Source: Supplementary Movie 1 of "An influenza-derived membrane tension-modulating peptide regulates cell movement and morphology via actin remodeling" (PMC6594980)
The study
The authors test whether M2[45–62], an 18-residue amphipathic peptide from the influenza M2 protein added from outside, changes cell membrane tension, actin organisation, cell movement and cell shape. They use COS-1 and HeLa cells and cultured rat hippocampal neurons.

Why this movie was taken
It is the "before" recording of a before/after pair (Movie 2 is 30 min after adding the peptide). It shows a growth cone, the growing end of an extending neurite, in a cultured hippocampal neuron from an embryonic day 18 rat, with no M2[45–62] added yet. The neuron expresses mRFP-actin (shown in grey), imaged by fluorescent speckle microscopy: actin built into filaments appears as distinct bright spots on a dim background, so that its movement can be followed. Single panel, one image every 5 s, 50 frames (about 4 min if every image is kept). No clock or scale bar in the frames.

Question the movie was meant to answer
How do actin speckles and the edge of the growth cone behave before the peptide is added, as a baseline for measuring the rate of actin polymerization?

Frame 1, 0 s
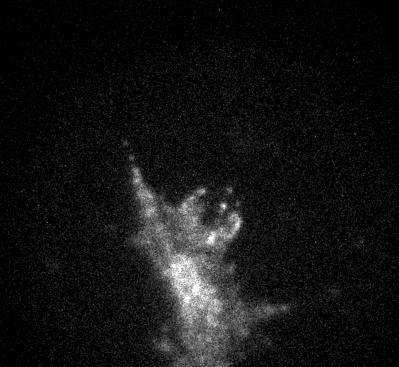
This growth cone is the motile tip of a hippocampal neurite, and its actin builds the protrusions that explore ahead. In growth cones generally, filopodia hold parallel actin bundles and the thin lamellipodial veils between them hold branched networks. Subunits add to filament ends facing the membrane, while membrane pushback and myosin II pull drive the network rearward, where it disassembles. Net advance of the edge is therefore roughly assembly minus retrograde flow, and tracking both speckles and edge gives a polymerization rate. Membrane tension is a load on those growing ends, so a peptide that inserts into the membrane could shift this balance; here, none has been added.

The cone already has distinct actin territories. A long, tapering filopodium, beaded with mRFP-actin toward its tip, extends from one side of the front, and a shorter process projects from the flank farther back. Beside the long filopodium, a thin lamella carries actin-rich ribs and a curled margin around an actin-poor gap containing a few isolated puncta, perhaps a ruffle or a veil between filopodia. The neurite neck is brightest, probably partly because it is thicker and holds more unpolymerized actin, so individual speckles should be easier to follow in the thin periphery. One frame cannot show whether any edge is advancing or retracting.

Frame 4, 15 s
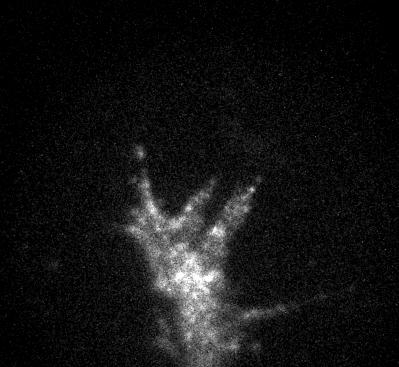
The growth cone is reorganising its front: the curled, ruffle-like margin opens within 5 s into a cluster of actin-rich prongs, which by 15 s forms one straight finger reaching farther forward. This suggests a ruffle settling or unfolding along bundles already present, with assembly at their tips probably adding length. The isolated puncta seen at 0 s may therefore have been parts of those bundles rather than free-standing spots.

Protrusion is local, not uniform. The long filopodium swings toward the middle of the cone and its base narrows, but its tip gains no lasting ground, as if assembly there is roughly matched by retrograde flow. Small spikes emerge on its outer flank. The rear process briefly broadens at its base at 5 s, then slims as that veil withdraws; its faint distal thread may partly have come into focus, since a spot already lay along its path. Speckle displacements must be separated from this swinging and unfolding before they can be read as flow.

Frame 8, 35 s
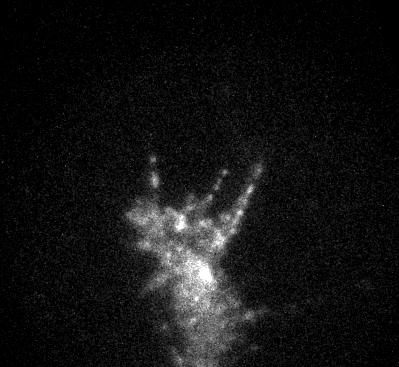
The growth cone is now thinning its broad fingers into slender filopodia, and actin flow becomes readable. In the long filopodium, the bead near the tip at 15 s moves steadily toward the base at every step, while a faint tip extends beyond it by 20-25 s, then retreats, and a second bead follows rearward. This supports the earlier idea of tip assembly opposed by retrograde flow, with flow probably winning at the end. On the opposite filopodium, speckles also move baseward from 25 to 35 s while its tip gains some ground, so assembly there probably exceeds flow.

A dense actin cluster appears between the long and middle filopodia at 25 s and drifts rearward; local assembly or a folding veil could produce it. Below the long filopodium, the flank becomes lobed and sends out a knob at 30 s that tapers into a spike by 35 s. Central actin compacts into one bright patch, perhaps through myosin contraction. The rear process fades, but loss of focus could explain that as well as retraction.

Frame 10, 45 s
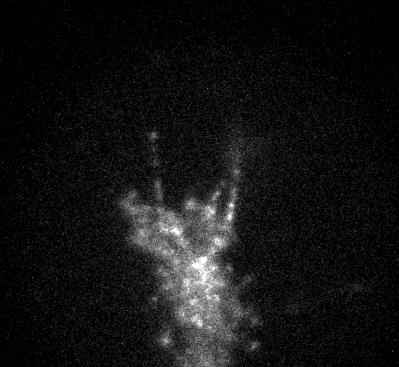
The growth cone is lengthening some filopodia while withdrawing another, so assembly and flow are balanced separately in each. The long filopodium's faint tip lies farther out by 40 s, and by 45 s it ends in a distinct spot, while the bead nearer the base keeps sliding inward. That opposition points to new assembly at the tip, though some of the distal shaft may simply have come into focus. The opposite filopodium swings toward the midline and its blurred tip reaches farther; its beads barely move baseward from 40 to 45 s, so flow there is probably slow. The middle filopodium shortens at each step, and actin gathers at its base.

The dense cluster between long and middle filopodia keeps moving rearward and trails into a strand toward the neck, as expected for inward-drawn actin. The flank spike thins, then disappears. The compact central patch breaks into many speckles at 45 s, when the neck looks sharper, so the earlier suggestion of myosin compaction is weakened: focus could explain much of that change.

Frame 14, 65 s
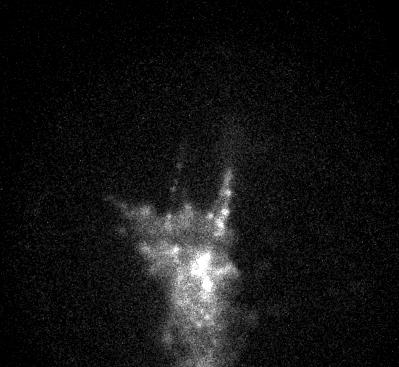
The growth cone keeps assembling at its long filopodium while older filament flows rearward, and one flank starts a new protrusion. The long filopodium's terminal actin spot slides baseward at every step, and at 60 s a fainter spot lies beyond it, near where the tip stood at 45 s. Subunits were therefore probably still adding fast enough to hold the tip, which draws back only by 65 s; the swing toward the midline and a fading base could also shift the shaft's focus. In the opposite filopodium, beads crowd toward the base and the outer shaft blurs into haze from 45 s, then sharpens again by 65 s. It has probably lifted out of the focal plane, so its apparent shortening is not good evidence that flow is winning there. A neighbouring spike folds against it and largely merges, probably by bundling. A short middle prong appears by 50-55 s and has sunk back by 65 s.

The lobed flank lamella smooths, then tapers from 60 s into an outward-pointing filopodium, while an actin-poor cleft opens behind it. Central actin again condenses into a patch that persists from 50 s, reviving inward flow and myosin pull as likely causes after the doubt at 45 s.

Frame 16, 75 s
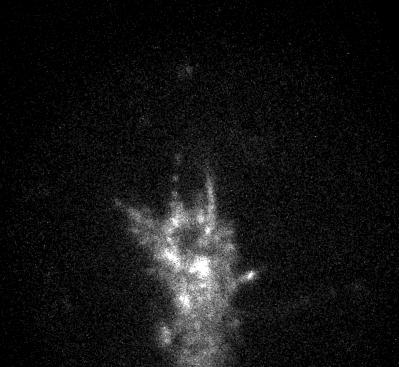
The growth cone keeps turning over actin without net advance, and the long filopodium now shows this most clearly. Its leading bead slides baseward through 70 and 75 s at a fairly steady pace, while a fresh spot appears beyond it by 75 s. That fits newly added subunits following older filament rearward, as on a treadmill. Actin also thickens at its base, restoring the shaft that had faded.

The opposite filopodium bends toward the midline and loses its distinct beads, so its flow cannot be read reliably here. Between the two bases, the lamella clears into an actin-poor pocket, perhaps where network disassembles or is pulled into the surrounding ribs. The lobe behind the cleft draws inward and compacts, while the central patch stays put, consistent with a site where inward-moving actin collects.

On the other flank, a blunt knob sharpens into a thin spike by 70 s and carries a dense actin spot by 75 s, probably a newly bundled filopodium, though focus may add to the spot's brightness.

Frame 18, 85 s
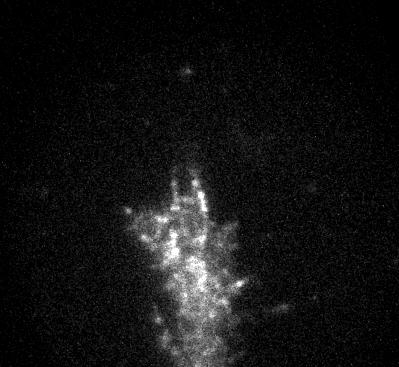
The growth cone now pulls its filopodia back while a veil fills in between the two main ones. In the long filopodium the tip withdraws at each step and no fresh spot follows beyond it, so retrograde flow probably outpaces tip assembly. The opposite filopodium regains readable speckles at 80 s, and its dense shaft segment then slides baseward by 85 s. Between them, the actin-poor pocket closes and an actin band bridges the shafts farther forward by 85 s, as expected if branched network advances between bundles, though a fold could look similar.

The new flank spike's dense actin spot moves baseward at a similar pace in both steps. A faint tip lies ahead of it at 80 s but shortens by 85 s, which supports a real bundle under flow. The outward-pointing filopodium also retracts, leaving a speckled lamella. The central patch loosens as the neck resolves into speckles, so focus may again contribute.

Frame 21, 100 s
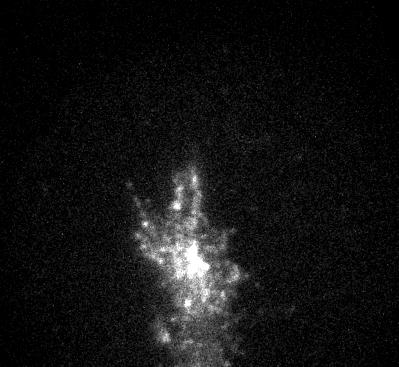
The growth cone stops losing ground at its two main filopodia and builds a new one on the flank, while actin gathers at its centre. The front veil reaches farther between the main shafts at 90 s, then thins into a gap by 100 s, so this branched network is probably short-lived. Both tips roughly hold position while actin still moves baseward: the opposite filopodium's dense segment slides rearward by 90 s before losing definition, and a bead in the long one does so from 95 to 100 s. Assembly there probably about matches flow.

From the speckled flank lamella, a slender filopodium becomes clear by 95 s. Its tip gains a little by 100 s while its bead moves baseward, so assembly likely exceeds flow, though focus may help reveal it. Separate central clusters shift rearward and merge into one dense patch, consistent with inward flow and myosin compaction. The other flank's spike loses its dense spot to a rounded margin, but a faint thread along nearly its old line at 95 s suggests the bundle may persist, mostly out of focus.

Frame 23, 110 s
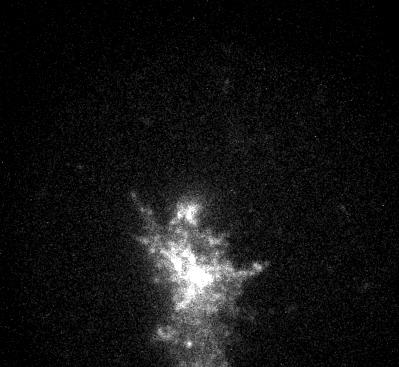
The growth cone loses ground at its front while a flank filopodium re-emerges, so assembly and flow are balanced locally rather than across the whole cone. The two main filopodia shorten by 105 s, lean together and by 110 s have collapsed into one compact, actin-dense stub. Retrograde flow outrunning tip assembly, with the bundles buckling or merging, would explain this. The haze ahead of the stub suggests that part has lifted out of focus, so not all the shortening need be disassembly.

On the flank with the rounded margin, a slender filopodium is sharp by 105 s, then holds its length while actin brightens near its tip. It reaches about as far as the faint thread seen on nearly the same line at 95 s, so it probably returned to focus and filled with actin rather than growing out within 5 s. The filopodium on the other flank stops gaining ground: its terminal spot slides baseward at each step and its tip slowly retracts.

The central patch shifts rearward at both steps and by 110 s grows arms toward the neck and the retracting flank, consistent with actin being drawn inward, probably by myosin II.

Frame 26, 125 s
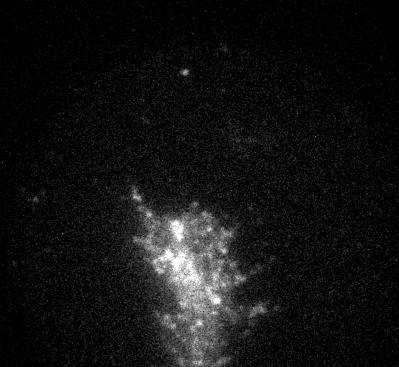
The growth cone exchanges its compact front for a broad, speckled lamella. The dense stub slides rearward at each step, as expected for a contracted bundle carried by retrograde flow. Beside it, a veil fills with separate actin speckles and forms a rounded margin by 120-125 s. New branched network could explain this, but so could the lamella settling into the focal plane, since the haze over the stub clears and the neck also resolves into speckles.

The flank filopodium that was retracting at 110 s reverses: its tip reaches farther by 115 s, then its beads move baseward while a faint tip stays slightly ahead, suggesting renewed assembly nearly matching flow. On the other flank, the filopodium's dense spot moves baseward as its shaft shortens, leaving a faint outer thread at 125 s. Behind it, actin brightens into a knob where the rear process meets the cone, so this is probably that older process coming back into view rather than a new protrusion.

The central patch breaks up by 120 s and only partly re-forms, so the inferred myosin compaction is either short-lived or partly a focus effect.

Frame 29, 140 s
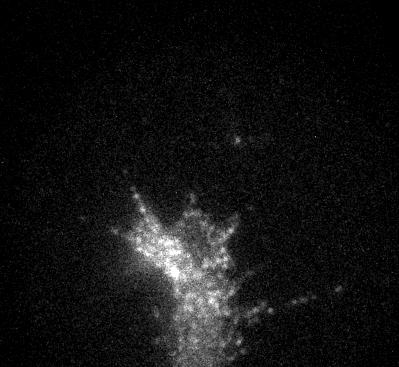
The growth cone feeds its collapsed bundle into the central actin while rebuilding fine filopodia at its edge. The dense stub moves rearward and by 135 s merges into an oblique actin-rich band leading to the neck, as expected for filament delivered by retrograde flow. The flank filopodium gains ground while treadmilling: its bead slides baseward at each step, yet by 140 s fresh spots lie beyond it and the outermost one stands well ahead of the tip seen at 125 s. Assembly at its tip therefore probably exceeds flow here, though part of the faint distal shaft may have come into focus.

The front lamella's rounded margin sharpens into a thin front spike and an outward-pointing rib, while its interior thins to an actin-poor pocket, so the veil is again short-lived.

Farther back, the long beaded rear process returns along its earlier line. Its distal beads were already there at 130 s and then shift baseward, so focus probably reveals an existing filopodium under flow rather than rapid growth.

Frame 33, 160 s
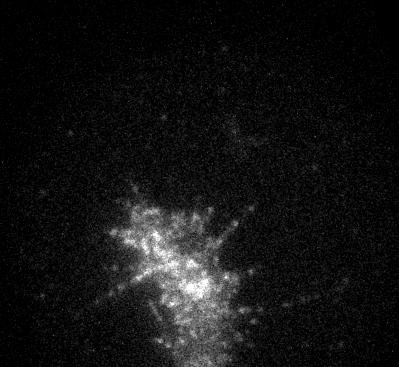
The growth cone spreads its contracted actin band back into a broad speckled front, with flow continuing beneath. The actin-poor pocket fills with puncta and the front spike is lost, leaving a blunt margin by 160 s, consistent with network reforming between bundles. On the flank filopodium, beads slide baseward while a faint tip edges farther at 145 s and stays extended through 155 s, then draws back by 160 s as its base widens into lamella.

A long beaded filopodium appears behind it at 150 s, where there was only haze at 145 s, so it probably settled into focus rather than grew in 5 s. Its beads move baseward through 160 s as its tip withdraws, showing retrograde flow.

The outward-pointing rib becomes a slender filopodium. Its bead slides baseward to 155 s, barely shifts from 155 to 160 s, and meanwhile a faint shaft appears farther out. Flow may have paused while the tip kept growing, perhaps through adhesion, but this is one bead in one step. A stationary spot lying just ahead, present before the rib reached it, is probably stuck to the substrate and does not mark the tip. Actin condenses again near the neck from 155 s, suggesting that inward delivery and myosin pull recur. The rear process dims but keeps its line, supporting focus loss rather than retraction.

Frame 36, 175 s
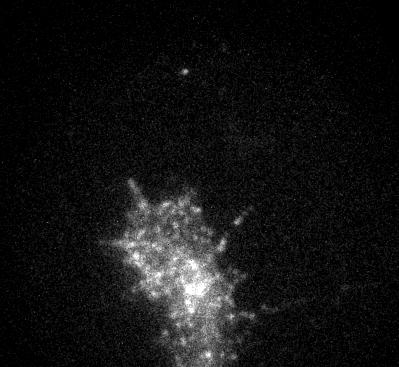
The growth cone replaces its oblique actin band with a broad, evenly speckled lamella, while retrograde flow runs through its outward-pointing filopodium. There, a new bead lies near the tip at 165 s, farther out than the one that paused at 155-160 s, and slides baseward at every step while the inner bead also travels inward. A faint shaft still extends beyond the outer bead at 175 s, so new assembly probably replaces part of the filament being removed. The earlier pause was therefore brief, as if a transient adhesion had released.

The flank filopodium that drew back at 160 s sharpens again at the front corner by 170 s; its tip then holds while the dense spot at its base moves inward, again suggesting treadmilling. The long beaded filopodium farther back dims, shortens to a stub by 170 s and is absorbed into a rounded margin, probably by flow outrunning assembly, though defocus may hasten its fading. Between the two, a separate thread appears on the flank and gains actin at its base.

The central patch persists near the neck even as the band disperses, supporting a lasting collection site for inward-moving actin.

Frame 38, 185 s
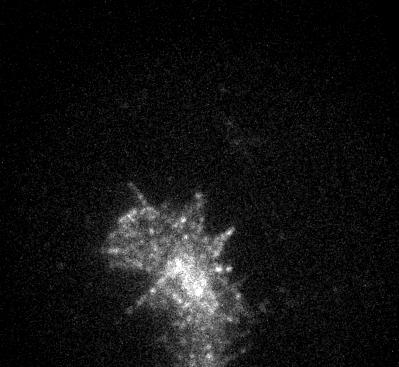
The growth cone spreads a veil on one flank while its outward-pointing filopodium loses ground. The flank lamella fans out by 185 s, its actin-rich rim advancing between the front-corner filopodium, whose tip stays nearly still, and the thread farther back on the flank. This suggests branched network filling in between existing bundles.

Behind this fan, the rounded margin opens into a cleft by 180 s and exposes a beaded filopodium. Its bead then slides baseward while the shaft beyond it lengthens and swings toward the neck, consistent with tip assembly outpacing flow, though focus may contribute. The bundle that seemed absorbed by 175 s may therefore have persisted within the margin.

The outward-pointing filopodium's outer bead keeps moving inward, but from 180 s little or no shaft remains beyond it and by 185 s the base thickens, so assembly probably no longer replaces removed filament. At the front, a new spike carries an actin spot at 180 s that moves rearward by 185 s. The central patch elongates toward the exposed bundle, possibly receiving its actin.

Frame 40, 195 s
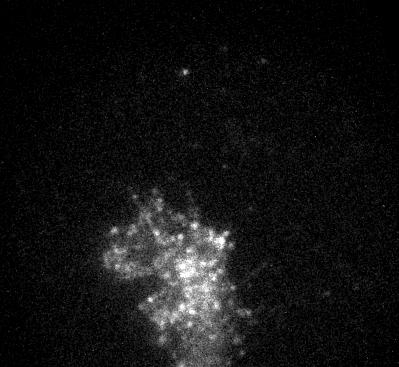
The growth cone breaks its smooth flank veil into ribs and carries actin inward along them, with little lasting edge advance. By 190 s the fan's continuous rim gives way to separate bundles. By 195 s its interior is actin-poor, again pointing to a short-lived network. The filopodium crossing the front of the fan shortens at each step while beads along its embedded base shift inward, so flow probably exceeds assembly there. At the front spike, by contrast, the dense spot moves rearward while a faint thread stays ahead, consistent with continued tip assembly.

The outward-pointing filopodium collapses into a broad wedge, then a compact actin cluster, probably as its bundle is pulled back and folds. Nearer the neck, lamella fills beside the exposed filopodium by 190 s. Its faint outer shaft is then lost by 195 s, leaving a pointed, speckled lobe, so the apparent lengthening at 185 s did not last. The central patch persists, but sharper speckles across the cone suggest focus adds to its breakup.

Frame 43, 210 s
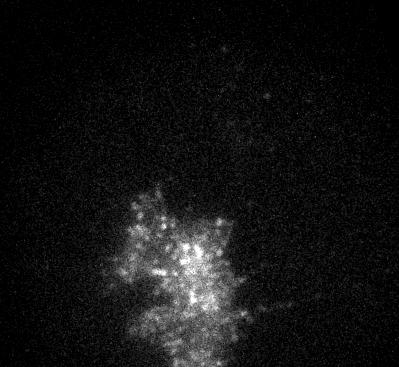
The growth cone draws its flank fan inward while rebuilding a smooth veil at the front. The fan's outer margin withdraws by 205 s, becoming narrower and ragged by 210 s, as flow outruns assembly there. The filopodium at its front keeps losing ground: its terminal spot slides baseward at every step and its tip draws back toward the margin. Its close neighbour behaves differently, extending a faint tip by 200-205 s before slipping back at 210 s. Two adjacent bundles can thus differ in whether tip assembly keeps up with flow.

Beside them, the old front spike's thread is lost by 205 s, and a thin lamella fills to a straight margin. The collapsed cluster from the outward-pointing filopodium first separates into speckles, then central actin spreads forward along the cone's axis, ending as several dense patches. Inward delivery of the bundle's actin probably contributes.

The lobe nearer the neck turns hazy, so its lost speckles may reflect focus. On the opposite flank, a long beaded rear process reappears within 5 s, supporting the earlier view that it had left focus rather than retracted.

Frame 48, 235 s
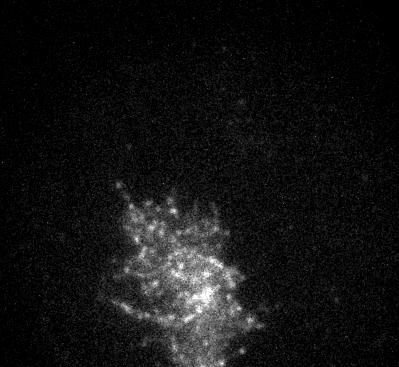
The growth cone renews its filopodia by treadmilling while its lamella fills and actin collects toward the neck. The lobe nearer the neck sharpens into a filopodium by 220 s. From 225 s its bright bead moves inward while a faint tip stays ahead, and by 235 s its shaft curves continuously toward the central patch, a likely route for inward delivery. Its bundle may have persisted out of focus after its shaft seemed lost at 195 s.

A front filopodium gives the cleanest baseline: its bead slides baseward at each step from 225 s, a new spot appears beyond it at 230 s and follows. New filament is therefore probably added at the tip as older filament flows back.

Between the front bundles, a notch stays open through 225 s; thin lamella fills into it from 230 s and bears short spikes by 235 s. The flank fan draws inward. Central actin shifts rearward, and an actin-rich arc crosses the cone at 235 s, perhaps network compacted by myosin II, though sharper focus may help reveal it.

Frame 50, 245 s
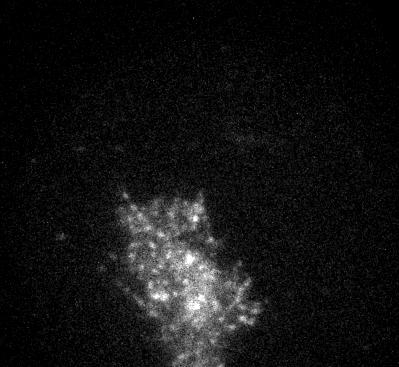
The growth cone ends this baseline as it began, turning over its actin without lasting advance. The front filopodium's outer bead slides baseward at both steps, leaving only a faint tip ahead by 245 s, so flow is probably slightly outpacing assembly. On the opposite front corner, a dense spot appears at 240 s and moves rearward by 245 s beneath a spike that still points forward, again suggesting treadmilling. Speckled lamella fills between these bundles to a nearly straight margin.

The filopodium nearer the neck loses its curved link to the central patch by 240 s. Its bright bead then fades, leaving a faint, straighter thread against the flank, so the inward route proposed at 235 s was brief or only briefly in focus. The actin-rich arc also scatters into speckles, weakening the case for lasting compaction. On the opposite flank, a ribbed fan emerges, perhaps a new veil. The central patch rounds up, then loosens while persisting near the neck.

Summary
The growth cone keeps its protrusions by adding actin at the membrane while older filament flows inward. In other growth cones, membrane pushback and myosin II drive this flow, and blocking myosin slows it by up to half (PMC3281045); here both are inferred. From 0 to 75 s, the cone reaches out with a few long filopodia, whose beads of mRFP-actin slide baseward, with fresh spots appearing beyond them (60 and 75 s). By 110 s the two main filopodia collapse into an actin-dense stub, which moves rearward and joins the central actin by 135 s. A broad speckled lamella replaces it from 125 s, with short-lived veils, a flank fan (185 s) that later draws inward, and renewed filopodia (225-245 s). Actin repeatedly gathers near the neck, probably delivered by flow and perhaps compacted by myosin. The front ends behind its early reach, while the middle of the body becomes about a third broader, so turnover continues without net advance. Focus changes probably account for some appearances and losses, including the flank filopodium that returns at 105 s and the rear process.

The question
Partly answered. Before peptide, speckles in filopodia move baseward at a fairly uniform pace: the beads that could be followed, in filopodia from early to late in the movie, differ less than twofold in mean speed. Edges do not share this uniformity; they advance, hold or retract locally. Where a tip holds as beads recede, assembly must roughly match flow; where it gains, as in the flank filopodium at 125-145 s, assembly exceeds flow; where it retreats, flow exceeds assembly. The clearest baseline is the front filopodium at 225-245 s, with support from the long filopodium at 45-75 s. Frames at 85 and 105-110 s show withdrawal. The movie gives no calibrated rate: it lacks a scale bar, 5 s steps make some speckles hard to match, and filopodia swing or leave focus. In control hippocampal growth cones on laminin, mRFP-actin speckles at the same 5 s interval flowed at 2.3 ± 0.3 µm/min (PMC6080949), a value to compare once the original calibration is applied. This movie alone cannot show a peptide effect.

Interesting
1. Neighbouring filopodia differ at the same moment: at 35 s one gains ground while another retreats, and at 200-205 s one extends beside another that withdraws. Since bead speeds vary little, the difference may lie mainly in assembly at each tip, set locally by proteins such as formins or Ena/VASP rather than by tension shared across the membrane alone. I am fairly confident of the difference, less of its source, and not of the molecules. Imaging a tip protein with actin, and measuring tension, would test it.

2. A bead in the outward-pointing filopodium nearly stops between 155 and 160 s while the shaft reaches farther out, with a new bead beyond it at 165 s, and flow then resumes. A transient adhesion clutch predicts this pairing of slower flow with protrusion; confidence is low, as it rests on one bead in one 5 s step, and a mismatched speckle or a focus shift could mimic it. Faster imaging with paxillin, shootin1 or L1 should show whether pauses coincide with adhesions.

3. Collapse of the two main filopodia at 110 s is followed by a broad lamella from 125 s. Recycled actin might feed the new network, but focus or coincidence could explain the sequence; confidence is low. Photoactivating actin in the stub, with z-stacks, would trace its fate; blebbistatin would test myosin's role.

